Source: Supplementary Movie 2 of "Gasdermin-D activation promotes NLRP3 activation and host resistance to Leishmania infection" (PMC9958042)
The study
The authors infect mouse bone marrow-derived macrophages with Leishmania parasites and test what the pore-forming protein Gasdermin-D does in plasma membrane permeability, inflammasome activation and control of the parasite.

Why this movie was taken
It is one of three matched live recordings (untreated, nigericin-treated, Leishmania-infected). This one has no parasites. Macrophages from wild-type C57BL/6 mice were pretreated for 4 h with LPS (100 ng/mL) and then given nigericin (10 µM), a bacterial toxin used as a reference inflammasome stimulus. Grey is phase contrast. Red is propidium iodide (5 µg/mL), present in the medium throughout; it is a dye that enters cells whose plasma membrane lets it through. Single panel, 40x objective, one image every 10 min for 20 h; the clock at top left reads hours:minutes:seconds. No scale bar is visible in the frames supplied.

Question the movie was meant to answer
Do macrophages given nigericin take up propidium iodide over 20 h, and if so when, in which cells and how strongly?

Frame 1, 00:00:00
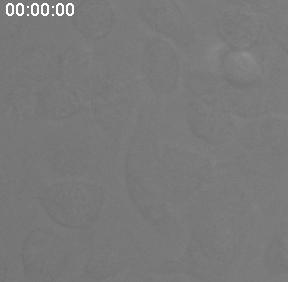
These are LPS-primed mouse bone marrow-derived macrophages, set up so that one death pathway can be watched through the plasma membrane. From other work, LPS acting through TLR4 and NF-κB raises NLRP3 and pro-IL-1β. Nigericin then exchanges K+ for H+ across membranes, and the resulting K+ loss triggers NLRP3 to assemble with ASC and caspase-1. Caspase-1 cleaves Gasdermin-D, whose N-terminal fragments form membrane pores that pass IL-1β and small molecules, usually followed by swelling and NINJ1-dependent rupture. Propidium is small enough to enter through such pores and fluoresces strongly on binding nucleic acids, so it reports permeability, but not which pore or tear let it in.

At the clock's zero no propidium signal is visible in any cell, so the macrophages' membranes are probably a working barrier. That reading is provisional, because no positive cell yet shows that the dye can be detected under these very low-contrast conditions. Most cells are broad and flat with faint outlines and granular interiors, as expected of adherent macrophages. One cell is rounded and refractile, so it is probably thicker and loosely attached, yet it too is propidium-negative; its shape alone does not mark it as dying. Any K+ efflux or inflammasome assembly already under way would be invisible here.

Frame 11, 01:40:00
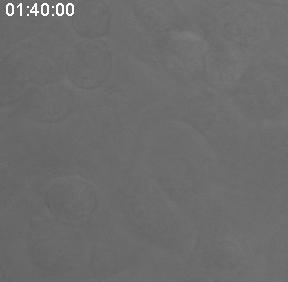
The macrophages show no propidium 1 h 40 min into the recording, so none has demonstrably opened its membrane to the dye, although several have changed shape. This absence is weak evidence for an intact barrier: phase contrast is still very low, and no positive cell has yet shown that entry could be detected. The initially rounded, refractile cell loses most of its refractility within about 30 min and has a broader, granular outline by 50 min. It is probably settling or spreading, which supports the earlier caution against calling it dying. Other cells go the opposite way: the cup-shaped one becomes nearly circular by 50 min, and one in the cluster across the field rounds up over the first hour or so. Loss of ion balance under nigericin could drive this rounding, but ordinary macrophage motility could too.

A smooth, broad arc now borders the large central cell, either a spread lamella or early ballooning. In other work, nigericin causes lytic death of LPS-primed mouse macrophages in experiments lasting about 1 h [PMC12591955], and THP-1 monocytes take up propidium by 1 h [PMC12501301]. Inflammasome signalling may therefore be under way here, but a few pores or weak dye entry could escape detection.

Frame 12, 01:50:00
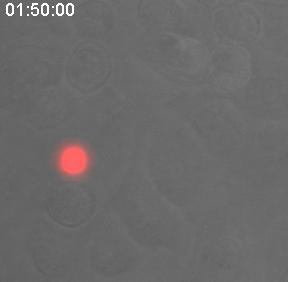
One compact, propidium-positive body has appeared, the first evidence in this movie of a plasma membrane open to the dye. Its signal goes from undetectable to apparently saturated within one 10 min interval. It is round and smaller than the neighbouring macrophage bodies, which fits propidium bound to DNA in a nucleus. The moment of entry is uncertain, however: in the matched Leishmania-infected recording the first propidium also appears at 01:50, so detection of the dye may only have begun or improved about now. If entry is recent, the timing fits nigericin-driven pyroptosis through Gasdermin-D pores, with or without later rupture, but the dye cannot tell these apart.

No clear cell outline was visible at that spot 10 min earlier. The body may belong to a very flat macrophage whose edges the weak contrast missed, or to an already dead cell that drifted in and settled. If so, the membrane opened elsewhere and earlier.

The rounded macrophage right beside it stays propidium-negative, as do all the others, so rounding alone still does not predict dye entry. The large central cell's smooth arc is now indistinct, giving no support for ballooning.

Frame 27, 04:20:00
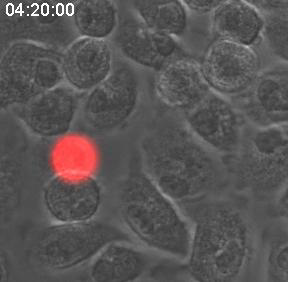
Almost the whole macrophage population is still holding its membrane barrier at 4 h 20 min: the first propidium-positive cell remains the only one. Its neighbours keep sharp outlines and distinct nuclei while shifting position and shape. A tapered cell near the left-hand cluster, for instance, becomes a broad oval by the end, so these cells look alive rather than lysed. The rounded macrophage touching the dead one has excluded dye throughout. This is less death than primed macrophages usually show under nigericin in other work. NLRP3 activation may be weak or delayed here, or membrane repair may be removing a few pores; the dye cannot tell.

The propidium disc of the dead cell widens about one and a half times between 02:20 and 02:50, exactly as phase contrast sharpens, then stays steady. Its edge stays equally crisp, and the untreated and infected recordings clear in the same way in their first hours. The widening is therefore probably a gain in imaging clarity rather than nuclear swelling or a cell lying out of focus. It says nothing about which layer the cell lies in, but the earlier small size is now weaker evidence that the dye marked only a nucleus.

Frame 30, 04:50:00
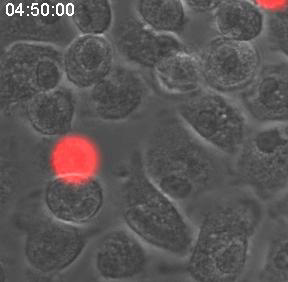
A second propidium-positive cell has come into view at the top edge, beside the rounded macrophage in the upper right cluster, so dye entry is no longer confined to one cell. Its signal is absent at 04:30, a sliver at 04:40 and a larger, bright cap at 04:50. Because the field cuts it off, that growth could be dye loading, swelling or a dead cell drifting inward, and its membrane may have opened before it was visible. Nearly three hours after the first, it suggests sporadic, unsynchronised death rather than a wave, perhaps because cells reach the NLRP3 threshold at different times.

The rest still hold their barrier and reshape themselves. The tapered macrophage below the first dead cell pulls in its trailing process and rounds into a broad oval, which suggests working actomyosin and adhesion turnover. The granular cell in the upper cluster becomes more compact with a bright rim, yet excludes dye. The large macrophage at lower right now has a thin, smooth arc along one side, probably a lamella, though early ballooning is possible.

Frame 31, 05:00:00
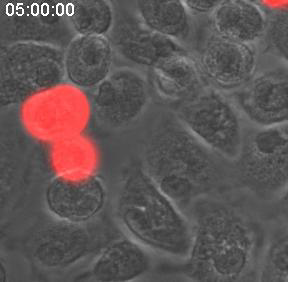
A macrophage in the left-hand cluster loses its membrane barrier between 04:50 and 05:00. It is the first death here that can be traced to a cell seen intact beforehand: it was granular, clearly outlined and propidium-negative 10 min earlier, and now its signal is saturated. Propidium covers the whole body, so it probably binds cytoplasmic RNA as well as nuclear DNA, although glare may add to this. The labelled area has two lobes and reaches past the old outline, mainly toward its right-hand neighbour, which suggests swelling or a membrane balloon. So abrupt, complete entry fits Gasdermin-D pores followed quickly by rupture, but the dye cannot separate those steps.

The dying cell lies against the first dead one, yet other touching macrophages still exclude dye, so one adjacent pair is weak evidence for spread between neighbours. The propidium-positive cap at the top edge shrinks, so its earlier growth more likely reflected movement across the field edge than dye loading.

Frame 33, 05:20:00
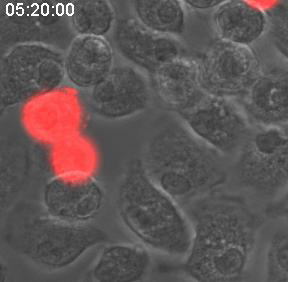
The newly permeable macrophage in the left-hand cluster is now losing volume on one side. Its lobe facing the right-hand neighbour, smooth and rounded at 05:00, turns ragged by 05:10 and has drawn back by 05:20, leaving faint propidium-positive specks at its edge. This supports the earlier idea of a membrane balloon, which probably deflated or tore; NINJ1-dependent rupture would fit, but retraction of the corpse could look similar. The specks may be shed fragments carrying RNA. A round outline, probably the nucleus, shows in the other lobe, so the propidium signal does extend into surrounding cytoplasm. Saturation hides any leakage.

No other macrophage becomes propidium-positive, including those touching the corpses, which argues against rapid spread by contact. The cell at lower left forms a broad body with a tapered process, suggesting active spreading. The positive cap at the top edge shifts sideways along its rounded neighbour, further favouring drift over dye loading.

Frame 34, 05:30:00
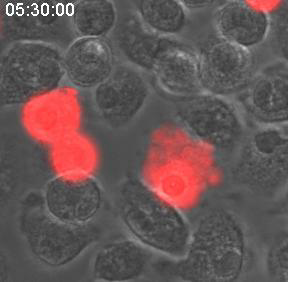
A flat, well-spread macrophage in the middle of the field loses its membrane barrier between 05:20 and 05:30, the second death traceable to a cell seen intact beforehand. Ten minutes earlier it excluded propidium and had a large oval nucleus. The nucleus outline is now smaller and rounder, which suggests nuclear condensation, as reported in pyroptosis elsewhere. Propidium is strongest around the nucleus and weaker in the lobed outer cytoplasm, probably reflecting DNA plus RNA-rich, thicker perinuclear cytoplasm, although glare contributes. The footprint changes little overall, but a small propidium-positive bud protrudes from one side, probably a membrane bleb. Large ballooning either did not occur or fell between frames.

This cell touched neither left-hand corpse, and its immediate neighbours still exclude dye, so contact is not required for death. With two traceable deaths in 40 min, loss may be accelerating, but the numbers are small. The lower-right macrophage draws in its spread margin, yet remains propidium-negative.

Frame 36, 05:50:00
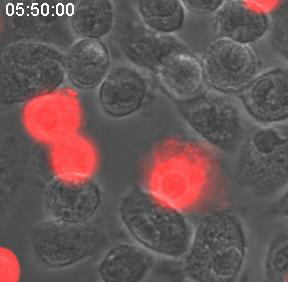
The central macrophage that lost its barrier at 05:30 is now collapsing around its nucleus. Its strongly propidium-positive lobes draw back into a rounder mass by 05:40 and compact further by 05:50, while a fainter, smoother propidium-positive fringe spreads outward, mostly on the side where the bud was. The bud is gone as a separate structure, probably absorbed into a thin, fluid-filled balloon, which other work describes after dye entry in pyroptosis. This revises my earlier doubt about large ballooning: it may simply have come after permeabilisation, although out-of-focus light or leaked RNA-bound dye could produce a similar fringe. The nucleus changes little in size, so any condensation was largely complete by 05:30.

Another propidium-positive cell appears at the lower-left edge at 05:40, already bright, but its death cannot be timed because it may have drifted in. Elsewhere, the tapered macrophage at lower left loses its process and becomes oval, and the one near the upper-left cluster rounds up. Both exclude dye, as do the corpses' immediate neighbours, so death still looks sporadic.

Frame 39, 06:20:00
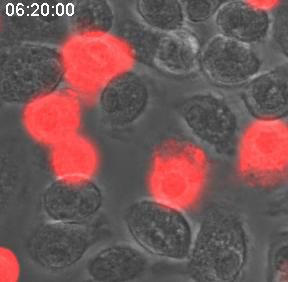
Membrane failure is speeding up: two more macrophages seen intact beforehand become permeable, making four since 04:50. A flat, granular cell at the right edge goes first, by 06:00, and its propidium already fills both a nucleus-bearing body and a smaller lobe toward the central corpse. That lobe is gone by 06:10 and a ragged fringe remains below the body, so it was probably a short-lived balloon that tore or drew back. The round macrophage above the left-hand corpses follows between 06:10 and 06:20. Its labelled area extends well past its former outline, suggesting swelling at or soon after permeabilisation, although glare exaggerates it.

Flat and round cells both die, so shape still predicts little. The macrophage touching the newest corpse sends out a taper at 06:00, rounds again and excludes dye, which argues against obligatory contact spread. Most of the central corpse's fringe fades, consistent with balloon collapse or dispersal of leaked, dye-bound material.

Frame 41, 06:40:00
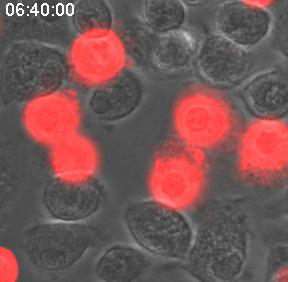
A fifth macrophage seen intact beforehand loses its barrier between 06:30 and 06:40: the oval cell between the central and right-edge corpses. It excluded propidium at 06:30, when its tapered end had shortened and its round nucleus showed clearly. By 06:40 it is a nearly circular, saturated body with a faint fringe. The rounding suggests lost adhesion and water entry through a leaky membrane, though glare enlarges the outline. Its nucleus keeps about the same size, so the condensation inferred in the central cell is not an obligatory early step.

The corpse that opened by 06:20 contracts to a compact disc by 06:30, leaving faint propidium-positive material beside it. Its swelling was therefore brief, fitting balloon collapse or rupture.

The newest casualty lies between two corpses, so local spread is possible, but other touching neighbours still exclude dye. Propidium also strengthens at the lower-right edge, where drift and dye loading cannot be separated.

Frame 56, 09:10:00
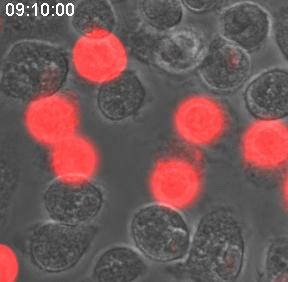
The burst of deaths has stalled: no macrophage followed intact within the field becomes strongly propidium-positive over these 2.5 h, so the earlier acceleration was not sustained. The bright bodies that come and go at the edges cannot be timed. Survivors may have blunted NLRP3 signalling or repaired their pores.

Instead, several survivors slowly gain a dim, patchy propidium signal, including the lower-right granular macrophage, one in the upper right cluster and, later, the one below the central corpse. The large left macrophage already had a trace at 06:40. Confined patches building over hours differ from saturation within 10 min, so they probably mark engulfed, dye-stained debris or dye taken up by endocytosis; limited leakage into nuclei remains possible, especially in the lower-right cell. Survivors also become more granular.

The macrophage beneath the upper-left corpse extends and withdraws thin ruffles on changing sides, implying working actin, and excludes dye despite prolonged contact. The central and right-edge corpses lose most of their fringes, leaving compact remnants.

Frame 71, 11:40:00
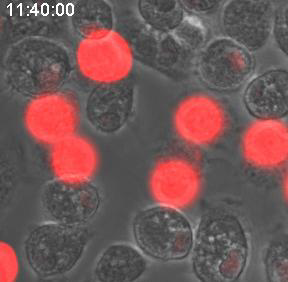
The survivors are probably admitting propidium slowly, without the abrupt barrier collapse of the earlier deaths: still no macrophage followed intact becomes saturated in these 2.5 h. The dim patches enlarge gradually and some gain smooth outlines. The lower-right cell's becomes bean-shaped, the one below the central corpse broadens, and a trace appears in the round, nucleus-like body of the macrophage under the upper-left corpse. Such loading fits a few Gasdermin-D pores partly offset by membrane repair, or another slow leak. This weakens my earlier preference for engulfed debris or endocytosed dye, though the irregular patch in the upper right cluster could still be either.

These cells are not inert. The refractile macrophage in the upper cluster flattens soon after 09:40 into a broad sheet with a taut, straight edge, implying new adhesion and actomyosin tension; two nucleus-like bodies there could be one binucleate cell or two overlapping cells. The macrophage under the upper-left corpse still ruffles, most around 11:20, so faint dye entry coexists with working actin.

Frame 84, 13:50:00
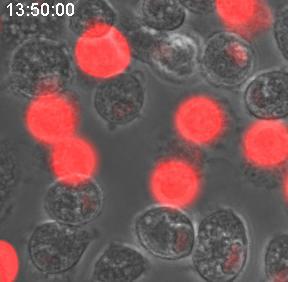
The seven-hour lull in abrupt deaths ends: the broad, round macrophage at the top of the upper right cluster loses its membrane barrier between 13:30 and 13:50, in visible steps. A small propidium patch near one margin is detectable from about 12:50 and grows slowly until 13:30. By 13:40 it is a brighter rounded body, probably the nucleus, with faint dye across the rest of the still-outlined cell, and by 13:50 that side is saturated with a diffuse fringe over much of the former footprint. The fringe is probably ballooned or leaking cytoplasm carrying RNA. The field edge hides part of the cell, but the stepwise filling inside its own outline argues against a corpse drifting over it.

Slow loading can therefore end in collapse within about an hour, yet other macrophages that have carried dim signal for hours remain unsaturated, so it does not always do so. In the ruffling macrophage under the upper-left corpse, the signal strengthens slightly within the nucleus-like body, favouring limited leakage over engulfed debris there.

The taut sheet in the upper cluster largely retracts after 13:30, leaving a refractile, rounded cell with a faint propidium patch. Lost adhesion or contraction could explain this, but it is not yet evidence of death.

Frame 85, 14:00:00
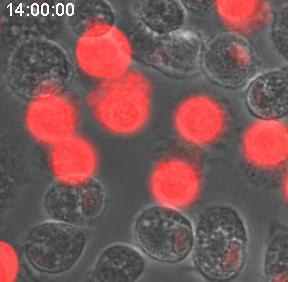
The macrophage under the upper-left corpse, which had ruffled for hours, loses its membrane barrier between 13:50 and 14:00. It goes from a dim patch to near-saturation in one interval. Propidium is strongest in a rounded body where the dim patch lay and where a circular, probably nuclear, outline now shows. That supports the earlier signal having been slight leakage into the nucleus. Weaker lobes bulge toward the old corpse and to one side, probably blebs or ballooning cytoplasm carrying RNA, though glare enlarges them.

This cell carried dim signal for more than two hours first, against about one hour in the cell that collapsed by 13:50. Both late deaths thus follow slow loading, whereas the five traced early ones showed no dye 10 min beforehand. Pore formation that finally outruns repair would fit, although the sample is small. It had also touched a corpse for over seven hours, so contact was not an immediate trigger.

Other dimly loaded cells stay unsaturated. The upper-cluster cell loses refractility and broadens, and the tapered lower-left cell rounds, so neither shape change coincides with barrier loss.

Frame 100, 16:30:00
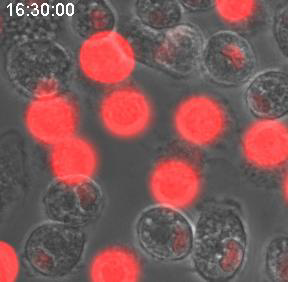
Another macrophage seen intact beforehand, the oval cell at the bottom edge, loses its membrane barrier between 15:00 and 15:20, the third abrupt death since 13:30. It shows no propidium up to 15:00, a dim, rounded, probably nuclear patch at 15:10 while its outline is still intact, and saturation at 15:20. Nuclear loading thus precedes whole-cell filling here too, but for only about 10 min, so dim signal can be a brief step to collapse or persist for hours, as in several neighbours. Its diffuse fringe later fades, leaving a compact body.

The macrophage that opened at 14:00 loses its lobes by 14:20, leaving a disc with a round, probably nuclear, outline. Such fast loss fits balloon rupture or deflation.

Dim propidium now reaches most survivors, rises faster than before 14:00 in several, and increasingly fills nucleus-like shapes, as in the lower-left cell and the one beneath the left-hand corpses. That favours slow leakage, perhaps through a few pores balanced by repair, though engulfed debris may explain irregular patches. The upper-cluster macrophage extends a broad, thin margin around 16:00 and withdraws it by 16:30, so its cytoskeleton still works despite its propidium signal.

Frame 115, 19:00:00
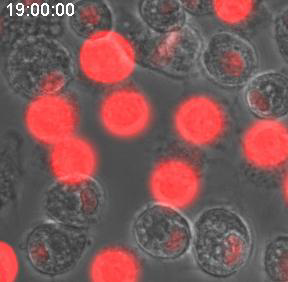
The survivors' membranes hold against abrupt failure: no macrophage followed intact becomes saturated over these 2.5 h, so the run of collapses that began after 13:30 has paused. Dye keeps accumulating, however. The signal rises by about a quarter in the lower-right cell and the one beneath the central corpse, and by nearly half or more in the right-edge cell and the one in the upper right cluster. A few others, such as the cell above the upper-left corpse, stay flat, so this is not a general brightening. Because propidium stays largely bound to nucleic acid, a freely open pore should fill the cell quickly; this gradual gain over hours suggests a slow, continuing leak, perhaps through few pores or pores that are repeatedly repaired.

Where the dye sits still favours nuclei. The large upper-left macrophage's patch, at first blurred against a corpse, becomes a clear oval by 17:40, and the irregular patch in the upper right cluster becomes rounder and more diffuse after 18:10. This weakens my suggestion that the latter was engulfed debris, though overlapping material remains possible.

The upper-cluster macrophage draws in by 17:20, then spreads a broad margin again by 18:10, and the lower-right cell rounds up, so working cytoskeletons persist despite dim loading. The corpses stay compact and saturated.

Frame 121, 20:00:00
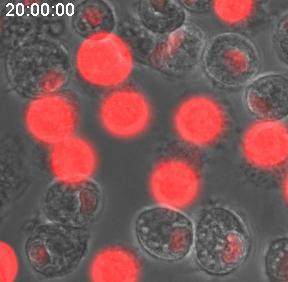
The surviving macrophages hold through the last hour: none goes from dim to saturated propidium. Dim signal still creeps up by roughly a tenth in the lower-right cell, the one beneath the central corpse and the right-edge cell, while others show no clear change. The slow leak inferred earlier therefore seems to continue in some cells, consistent with few pores open at a time, through repair or weak Gasdermin-D activation, though propidium cannot identify the route.

The survivors remain mechanically active. The upper-cluster macrophage draws its body in by 19:40, leaving a thin margin, then broadens again by 20:00. Its propidium patch turns, shortens and lengthens with it, as a deformable nucleus would, although overlapping material is still possible. Beneath the central corpse, another cell's blurred patch becomes a compact, nucleus-like block by 19:20, probably through reorientation or focus.

Over 20 h, this field shows two outcomes: abrupt, saturating dye entry, traced in eight macrophages seen intact beforehand and clustered around 05:00–06:40 and 13:30–15:20, and dim, lasting signal in most survivors. The timing fits nigericin-driven pyroptosis in a subset, but propidium alone cannot assign either outcome to Gasdermin-D.

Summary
In LPS-primed macrophages, nigericin is known from other work to drive K+ loss, NLRP3 and caspase-1 activation and Gasdermin-D pore formation. Here propidium reports only the last step, a membrane that lets dye through. No dye was visible until 01:50, when one bright cell of uncertain origin appeared; earlier entry could have been missed, because imaging was unclear for the first two hours or so. Most of the population then kept its barrier for three more hours. Eight macrophages seen intact beforehand later failed abruptly: five between 05:00 and 06:40, and three between 13:30 and 15:20. Most were near-saturated within one or two frames. Several showed short-lived lobes or fringes, probably ballooning cytoplasm, then shrank to compact, persistently bright bodies centred on the nucleus. From about 06:40, survivors slowly gained dim propidium, increasingly in nucleus-shaped areas, and several were still gaining at 20:00. Several still spread, ruffled or retracted, so dim dye entry did not mean immediate loss of cell function. All three late deaths were preceded by a dim, probably nuclear patch, lasting from about 10 min to more than two hours; the five early ones showed none 10 min beforehand.

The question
Yes, these macrophages take up propidium, but asynchronously and in two strengths. Strong uptake is first seen at 01:50 and, in traceable cells, at 05:00. It reaches only part of the field and includes both flat and round cells. Most survivors have weak signal by 20:00. The movie answers when, where and relatively how strongly fairly clearly after the first two hours: 04:50 few positive cells, 06:20 the first burst, 13:50 renewed loss with dim survivors, and 20:00 the final split. The absence of dye at 00:00 is less secure. It answers "how strongly" only partly, because bright cells saturate, and edge cells cannot be timed. In the matched untreated recording only one macrophage becomes saturated, at about 17:20, and dim signal is otherwise a small late patch, so most uptake here probably depends on nigericin, although each is a single field. Without Gasdermin-D-deficient cells it cannot be attributed to Gasdermin-D.

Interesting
First, dim propidium persists and often grows for hours in moving macrophages. This may be sublytic permeability partly offset by membrane repair; in THP-1 cells, Gasdermin-D pores can be cleared if nigericin is washed out within 1 h [PMC12501301]. I am fairly sure of the pattern, but unsure of the cause, since engulfed debris or endocytosis could contribute. Confocal imaging with a nuclear marker, dye pulses added late, and ESCRT-III inhibition in wild-type and Gasdermin-D-deficient cells would test it.

Second, deaths cluster around two periods separated by a seven-hour lull, and only the late ones show visible dim loading first. The late group could reflect delayed inflammasome activation, failing repair, another death route, or chance among eight cells, so confidence is low. The untreated cell that died at 17:20 also showed a dim patch 10 min earlier, so this sequence is not specific to nigericin. Many fields with an ASC reporter, caspase-1 and NLRP3 inhibitors, and untreated controls for phototoxicity would help.

Third, macrophages touching corpses often survive for many hours, and the corpses remain in place without obvious clearance. In the untreated recording, by contrast, the one bright corpse disappears by 17:50, soon after a neighbour reaches it, probably by engulfment. Contact is therefore not sufficient for rapid death, and nigericin may impair engulfment. The first point is secure in this field; the second rests on one control corpse. Spatial statistics on death times, and feeding labelled corpses to macrophages with or without nigericin, would test both.

